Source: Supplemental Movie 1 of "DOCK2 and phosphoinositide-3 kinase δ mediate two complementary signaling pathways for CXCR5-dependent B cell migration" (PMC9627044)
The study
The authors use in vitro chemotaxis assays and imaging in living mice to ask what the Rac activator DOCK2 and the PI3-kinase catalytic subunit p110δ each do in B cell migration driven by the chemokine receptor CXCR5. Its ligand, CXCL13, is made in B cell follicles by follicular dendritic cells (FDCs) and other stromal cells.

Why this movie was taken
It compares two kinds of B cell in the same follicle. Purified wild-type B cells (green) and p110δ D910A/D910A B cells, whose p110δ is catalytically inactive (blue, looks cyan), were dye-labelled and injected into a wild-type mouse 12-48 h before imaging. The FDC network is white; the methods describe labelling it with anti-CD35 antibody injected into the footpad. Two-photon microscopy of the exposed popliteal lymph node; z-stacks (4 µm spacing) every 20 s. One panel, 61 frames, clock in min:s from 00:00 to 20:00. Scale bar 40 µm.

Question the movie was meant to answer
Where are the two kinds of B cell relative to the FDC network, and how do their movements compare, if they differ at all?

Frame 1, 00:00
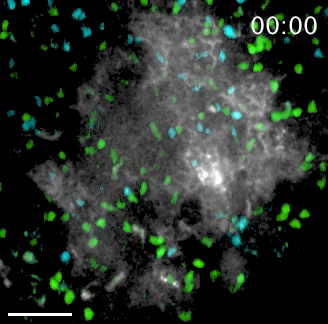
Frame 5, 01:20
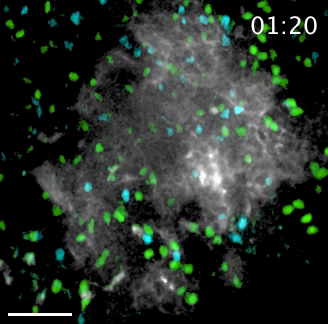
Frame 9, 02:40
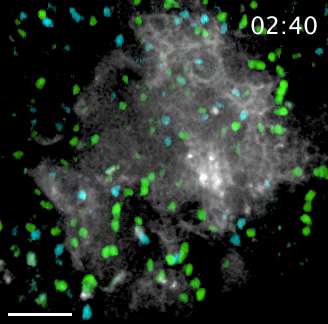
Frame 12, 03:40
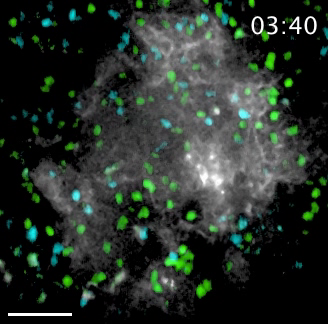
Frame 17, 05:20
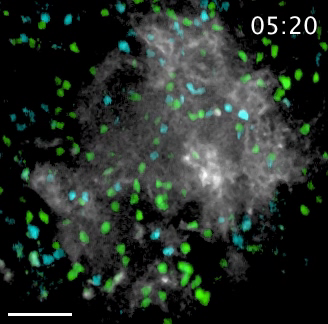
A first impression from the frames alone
The mutant speed deficit may shrink over the 20 minutes. Seen and measured in the notes: early on the gap is wide (medians of about 6 against 3 µm over the first 80 s). It is still clear at 12:40 (4.6 against 2 µm). From 15:00 nearly still cells are about equally common in both kinds for an interval, and by 18:40-20:00 the displacements largely overlap. A single whole-movie median would hide such a trend. Inference: mutants could be speeding up, wild-type cells slowing as they gather, or the newly visible mutants could be a more mobile subset at another depth. A fixed signalling defect would be expected to give a steady gap, so a trend would matter. The intervals differ in length, so the trend is a hypothesis.

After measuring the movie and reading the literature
Mutant B cells stay slower throughout
In one mouse follicle, B cells with inactive p110δ moved at about 55-70% of the normal cells' pace in all six equal time bins, so their suspected catching-up over 20 minutes is not found when all trackable cells are measured.

The proposal was that B cells with inactive p110δ start far slower than wild-type neighbours and catch up over 20 minutes. Two tests cannot be run: there is no second follicle, and no 3D stack. What can be tested is lateral movement in this one projected movie.

I tracked both cell kinds through all 61 frames after removing immobile bodies and debris: 371 wild-type and 159 mutant tracks of four or more points. Measured as displacement over one minute, mutants are slower in 6 of 6 equal time bins, each confidence interval lying below parity. Wild-type medians stay at 4.5-4.9 µm/min and mutant medians at 2.6-3.2. The ratio is 0.66 in the first bin and 0.68 in the last, with a slope near zero; its interval, -0.017 to +0.017 per min, excludes the +0.025 needed to close the gap. Nearly still cells are commoner among mutants in 6 of 6 bins, including 15:00-16:20 (34% against 17%). Single cells do not accelerate: 29 of 53 long mutant tracks and 51 of 105 wild-type tracks are faster in their second half.

The method finds a trend when one is put in: mutant playback doubled from frame 31 raised the ratio to about 0.9, and a gradual ramp raised it to 1.02.

Some measurements lean the other way. Over 80 s displacements, the reader's windows give 0.53, 0.48, 0.63 and 0.63; the late/early interval (0.82-1.80) is too wide to decide. On the FDC network the last bin is 0.82 (0.56-1.02; 24 mutant tracks), so late parity there is not excluded. The ratio dips to 0.54 at 10-13 min and recovers. Mutant image self-correlation rises, opposite to speeding up. A drift of about 1-1.5% per minute would be missed.

The reader was right that visibility changes: mutant-coloured area doubles and mutant blobs enlarge. Later entrants show no convergence; the cohort present at the start is too thin after 10 min (4-6 mutant tracks) to be a strong test.

Seen: a persistent gap without a detectable trend. Untested: why it first seemed to shrink. Small samples are a plausible cause, since ten mutant and fifteen wild-type draws from a constant pool give ratios of 0.30-1.22, but the reader's counts are unknown.

The source paper (PMC9627044) already reports the deficit as per-track averages over five mice, maintained without ICAM-1. None of its four figures plots speed against recording time. What remains is a null check in one follicle.

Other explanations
1. Mutants really speed up: mutant medians 3.14 and 3.20 µm/min in first and last bins; 29 of 53 long mutant tracks faster later, p=0.49. About 4%.
2. WT slow as they gather: WT medians 4.75 and 4.68; 51 of 105 long tracks faster later, p=0.97. About 2%.
3. Late-appearing mutants are a more mobile subset: mutant-coloured area doubles, 1605 to 3477 px, and blob area rises from 61 to 75 px, so what is visible changes. Later-entering tracks read 0.96, 0.74, 0.57, 0.55, 0.66, 0.67 (first bin only 35 mutant displacements), and large blobs 0.63, 0.59, 0.62, 0.54, 0.60, 0.68: no convergence. Small blobs wander: 0.77, 0.84, 0.44, 0.51, 0.72, 0.67. The cohort present at the start (0.58, 0.51, 0.75, 0.45, 0.52, 0.48) is a weak test: 24 mutant tracks in the first bin, only 4-6 after 10 min. About 3%.
4. A trend hidden by projection or by fast tracks breaking: vertical motion is lost; not excluded without stacks. Including two-point tracks gives the same flat 20 s ratio (0.79, 0.74, 0.75, 0.66, 0.71, 0.81). About 1%.

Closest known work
PMC9627044 (opened): the nearest; same cells and same movie, and the speed deficit is its published result. What is left is only that the deficit shows no trend within one recording, a null check. PMC8458560 (opened in passages): Itk-deficient naive T cells, same 20 s/20 min imaging, average track speeds; different cells and receptor, no clock-time analysis in the passages read. PMC6049032 (abstract in search only, not opened): tracking errors and acquisition artefacts in intravital movies. No report of a genotype gap changing within one recording was found in the searches.

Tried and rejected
Tissue drift (0.2 px or less per frame). Nine detection/link settings, none with a net rise beyond 0.07 from first to last bin. Large/small blobs, on/off FDC, early/late entry: small-blob and on-FDC bins wander, no consistent trend. Sliding 80 s windows 0.50-0.77, no overall rise. The subgroup and control analysis stopped with a script error in a check and was redone; bootstrap tests for the reader's windows, on-FDC cells and within-track change were added in a check.

